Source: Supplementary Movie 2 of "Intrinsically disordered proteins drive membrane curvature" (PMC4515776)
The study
The authors use purified proteins and artificial membranes, and separately cultured human RPE cells, to ask how different domains of the endocytic adaptor proteins Epsin1 and AP180 affect membranes. Epsin1 has a folded N-terminal ENTH domain and a long intrinsically disordered C-terminal domain.

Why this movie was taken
It belongs to an in vitro assay on giant unilamellar vesicles (GUVs), with no cells present. The GUVs contain 20 mol% DOGS-Ni-NTA, a lipid that binds histidine-tagged proteins, and 80 mol% POPC; this is the highest DOGS-Ni-NTA level in the assay. They were incubated with 5 µM his-tagged full-length Epsin1. Green is the protein label (Atto 488, according to the figure legend for this assay), so it shows where protein is, including on membrane. Single panel, spinning disc confocal; 20 frames about 200 ms apart, so about 4 s, played at roughly real time. The time since protein addition is not given. Scale bar 10 µm.

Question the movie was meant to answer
What do the shape and arrangement of the protein-labelled membrane look like at this high density of binding lipid, and do they change over a few seconds?

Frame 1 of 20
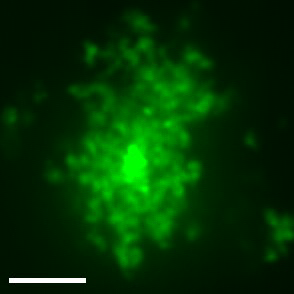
This is a cell-free system: Epsin1 tethered by its his-tag to nickel-chelating lipids in POPC vesicles. In cells, Epsin1's ENTH domain binds PI(4,5)P2 and inserts an amphipathic helix at clathrin-coated pits, while its long disordered domain recruits clathrin and AP2. Here there is no PI(4,5)P2, so the tag does the recruiting, and helix insertion is probably weak. What remains is crowding: each disordered chain sweeps out a large volume, and neighbours packed on the outer leaflet should push each other apart, a pressure the membrane can relieve by bending outward. With 20 mol% binding lipid, the assay probes what membrane does when that pressure could be very high.

The membrane is already far from the smooth, closed sphere expected of a GUV. Epsin1 marks a ragged cluster roughly 20 by 35 µm, made of micrometre-scale clumps, short strands and a curved, loop-like segment, with smaller pieces lying apart from it. This fits a vesicle, or several, broken down into crowded fragments before filming began, though the breakdown itself is not seen. The intense core probably holds densely packed coated membrane, but only protein is labelled, so protein aggregation or vesicles stuck together could contribute. Whether the pieces are tubules, small vesicles or sheets is unresolved.

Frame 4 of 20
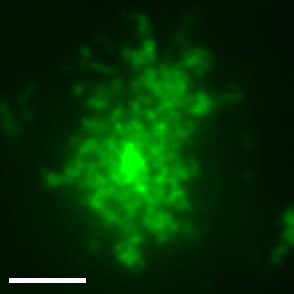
The Epsin1-coated membrane is flexible and constantly moving, but the assembly as a whole neither grows nor disperses over these 0.6 s. The dense core keeps its shape and nearly its place, while the margins rearrange from frame to frame: the loop-like segment breaks up into separate patches, and thin strands become clearer at two edges of the cluster. These strands probably swung into the optical section, since one slice cannot distinguish reorientation from real extension or scission.

Micrometre-scale displacement this fast fits thermal motion of soft, slender membrane, perhaps tubules or strings of small vesicles held at one end. That makes a wholly rigid protein aggregate less likely, at least at the periphery. Outlying pieces on opposite sides shift away from each other, so uniform drift cannot explain everything, and another nearly fades, probably by leaving focus. Crowding may have created this high-curvature membrane earlier; the present movement needs no continuing protein-driven remodelling.

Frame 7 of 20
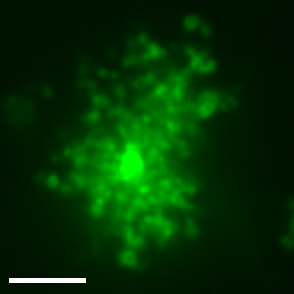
The Epsin1-coated membrane keeps fluctuating around a persistent core, and its margins now show more rounded bodies. An elongated patch on one flank resolves into a compact bead about 1.5 µm wide, still apparently joined to the cluster by a thinner bridge, and a 2 µm body comes into view beyond the upper margin within about 0.4 s. That is too sudden to be read as new budding; it more likely moved into the optical section. An outlying strand gives way to a faint ring and then a blurred disc, which fits a small vesicle or a curled strand changing focus.

These shapes favour a mixture of slender connectors and small vesicle-like swellings, perhaps beaded tubules, over simple tubules alone. Crowding on the outer leaflet could stabilise such outward curvature, but strands seen end-on would also look round. Faint streaks radiating from the core hint that strands are anchored there, holding the fragments together. Neither scission nor net growth is evident.

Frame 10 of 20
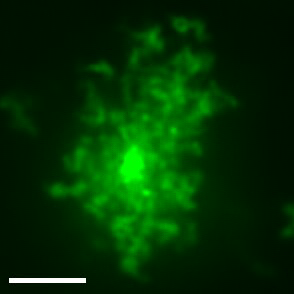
The Epsin1-coated membrane now looks more like a tangle of flexible strands than a set of beads, around a core that stays bright and in place. The blurred disc lying apart from the cluster passes through a diffuse patch and, within about 0.6 s, comes into view as a bent strand roughly 6 µm long. This weakens my earlier preference for beaded tubules, since at least some round bodies were strands out of focus, curled or seen end-on.

The 2 µm body at the upper margin has become a ring with a darker centre beside a hooked strand. Epsin1 around a protein-poor interior fits a small vesicle, perhaps continuous with a tubule, but a looped tubule would look the same. The bead on one flank persists, apparently still bridged to its neighbour.

Slender membrane flexing this fast is probably fluid and thermally driven, with crowding perhaps helping to keep it curved. The cluster's overall extent is almost unchanged, so the frames show no clear new tubulation or scission.

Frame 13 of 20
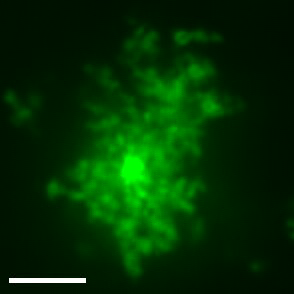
The Epsin1-coated membrane keeps flexing without spreading, and some pieces now hold their identity long enough to suggest their form. At the upper margin, the ring persists through all 0.6 s while the hooked strand beside it unbends into a nearly straight row of swellings. The two shift together by almost 2 µm and span about 6 µm, so they are probably one body: a small vesicle continuous with a beaded tubule, or vesicles stuck in a chain. This partly restores the beaded-tubule idea I had weakened.

Elsewhere, a short strand near the upper flank contracts to a bright spot, and 0.2 s later only a dimmer, longer patch lies there, perhaps the same strand at a new angle. A slender tubule tipping towards end-on would stack more Epsin1 along the optical axis and brighten in this way, so no new protein recruitment is needed.

The flank bead stays tethered by a thin neck. The core holds its position but loses the narrow upper end it had, shortening by about 1 µm. A lobe of packed coat may have tilted out of the optical section or drawn in; with the core's signal at its maximum, the movie cannot show whether it lost protein. Constant motion around a mostly stable structure suggests the major remodelling happened before filming.

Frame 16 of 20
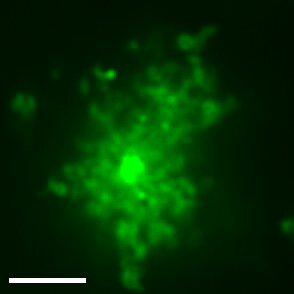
The Epsin1-coated membrane keeps bending, and one outlying piece now shows how a strand can pass for a vesicle. Apart from the cluster, a bent strand becomes a V, then a ring about 3 µm across, then a two-lobed horseshoe, all within 0.6 s. A flexible strand curling and partly reopening explains this better than membrane fusing into a vesicle, so a ring in one frame is weak evidence for a vesicle.

The ring and strand at the upper margin still move as a pair while the strand swings upward, which supports a physical link. The bright spot near the upper flank is back within 0.2 s, as bright as before, and then shows a hooked tail; a short strand tipping in and out of the optical section fits, while protein leaving and rebinding that fast does not. The flank bead elongates and its neck is no longer visible, but that neck may simply have left the optical section, so I would not call it scission.

The lower strand reaches about 1.5 µm further, perhaps by straightening, while a clump at the top shrinks to a faint spot. With the core unmoved, these opposing changes fit thermal rearrangement better than net growth.

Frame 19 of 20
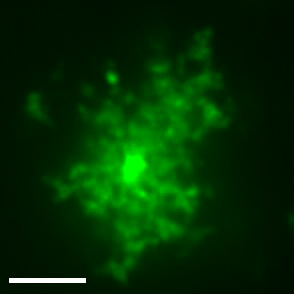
The Epsin1-coated membrane behaves like a bundle of soft, anchored strands, and several changes that might have been remodelling reverse within 0.6 s. The flank bead, whose neck I had lost, is now a branched strand joined to the cluster, so it had probably not pinched off. The lower strand's tip swings sideways by nearly 2 µm and draws back about 1 µm, curling into a small ring for one frame on the way, so its earlier lengthening was probably straightening rather than growth.

Apart from the cluster, the horseshoe opens into a bent strand about 4.5 µm long and moves about 1.5 µm towards the cluster, which supports curling without fusion. The rounded body at the upper margin behaves differently. It keeps a diameter near 2.5 µm, as a ring or disc, for most of this interval and for about 2 s in all, while its strand bends beside it. Only in the last 0.2 s does it blur into a broad swelling at the base of a crooked strand, perhaps by shifting focus. A small vesicle joined to a tubule remains the simpler reading, although a stable coil is possible.

The core barely moves. Crowding could explain why this membrane stays finely divided and does not round up, though the movie does not test that.

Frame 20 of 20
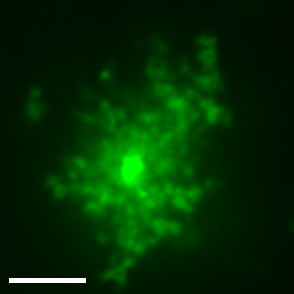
The Epsin1-coated membrane ends the movie still flexing around its anchored core, with no visible net growth or dispersal. In the last 0.2 s a small bright body above the cluster dims and shifts about 1 µm, as expected if a short strand tilts or leaves the optical section. The outlying strand, bent a moment ago, now looks like two joined lobes. At the upper margin, the blurred swelling sharpens again into a ring with a darker centre, beneath a short strand. A ring that returns after one blurred frame is more likely the same small vesicle coming back into focus than a strand that happened to coil twice, so a vesicle attached to a tubule is favoured here, though not proved.

Over about 4 s, the membrane looks like a finely divided, flexible network whose parts rearrange while its overall extent holds. Crowding by the disordered domains probably drove an earlier conversion of smooth vesicles into this high-curvature state, but neither that step nor its cause is shown here. The core could be packed membrane, protein aggregate or both.

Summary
Full-length Epsin1, held by its his-tag on nickel-chelating lipid, marks a flexible, finely divided assembly in a cell-free system. Without PI(4,5)P2, helix insertion is probably weak, so crowding among the long disordered domains is a plausible source of outward-bending pressure; in other work ENTH lacking its helix still made tubules at crowding densities [PMC9704533]. At 0 s the assembly is already a ragged cluster about 20 by 35 µm around a dense core, with no large smooth vesicle in view. By 1.2 s its margins show rounded bodies. One, 2–2.5 µm across, is a ring beside a hooked strand at 1.8 s, lies beside a row of swellings at 2.4 s, keeps its size until 3.4 s, blurs at 3.6 s and is a ring again at 3.8 s, so it is probably a small vesicle attached to a tubule. Other rings are strands: an outlying one curls into a ring at 2.8 s and reopens by 3.4–3.6 s. A flank bead that seemed detached at 3.0 s is a joined, branched strand at 3.6 s. The core drifts less than about 1 µm, although its upper end draws in by about 1 µm near 2.2–2.4 s, while the periphery fluctuates, probably thermally. Signal falls by nearly a fifth, as bleaching could explain, without clear growth or scission.

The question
Partly answered. At 20 mol% binding lipid, Epsin1-labelled material forms an irregular network of strands, beads and short branches around a dense core, with separate pieces nearby (all frames). The arrangement does change over seconds: peripheral strands swing, curl and straighten by micrometres within 0.2–0.6 s (compare frames 7, 13, 16 and 20), and after 3.8 s the fine pattern outside the core has almost no resemblance to the first frame, while overall extent and core persist (frames 1 and 20). Another movie of the study, with 5 mol% binding lipid and the Epsin1 C-terminal domain alone, shows a closed round vesicle about 14 µm wide carrying waving tubules; no such parent vesicle is visible here. That contrast fits more complete remodelling at high density, but protein and lipid both differ, so it is not a clean control. Most pieces cannot be sorted into tubules, vesicle strings or sheets in one optical section with only protein labelled. The movie does not show vesicles breaking down or establish that crowding caused it.

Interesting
First, the core stays bright and nearly fixed, and a small bright spot beside it keeps its place relative to it (frames 1–20), though the core shortens around frames 12–13. The core may be a collapsed vesicle, packed membrane or a protein condensate that anchors strands. I am confident of its persistence, not its nature, and its signal is at the display maximum. A lipid dye and photobleaching of each label would help.

Second, the strands bend strongly within a fraction of a second, suggesting soft, fluid membrane, and some look beaded (frame 13). One ring endures for about 2 s and returns after blurring (frames 10–20), while others last about one frame (frames 15 and 18). Persistence may separate true vesicles from curled tubules. Confidence is moderate for softness and for that one vesicle, low for beading. Electron microscopy and faster volumetric imaging could test it.

Third, pieces lie apart from the cluster, and one moves about 2 µm closer to it in the last 1.6 s (frames 12–20); earlier pieces there cross the edge of the field and cannot be traced. They may be products of earlier scission or tethered by threads too thin to see; confidence is low. Filming from protein addition with lipid dye, plus tag removal by imidazole to test reversibility, could decide.

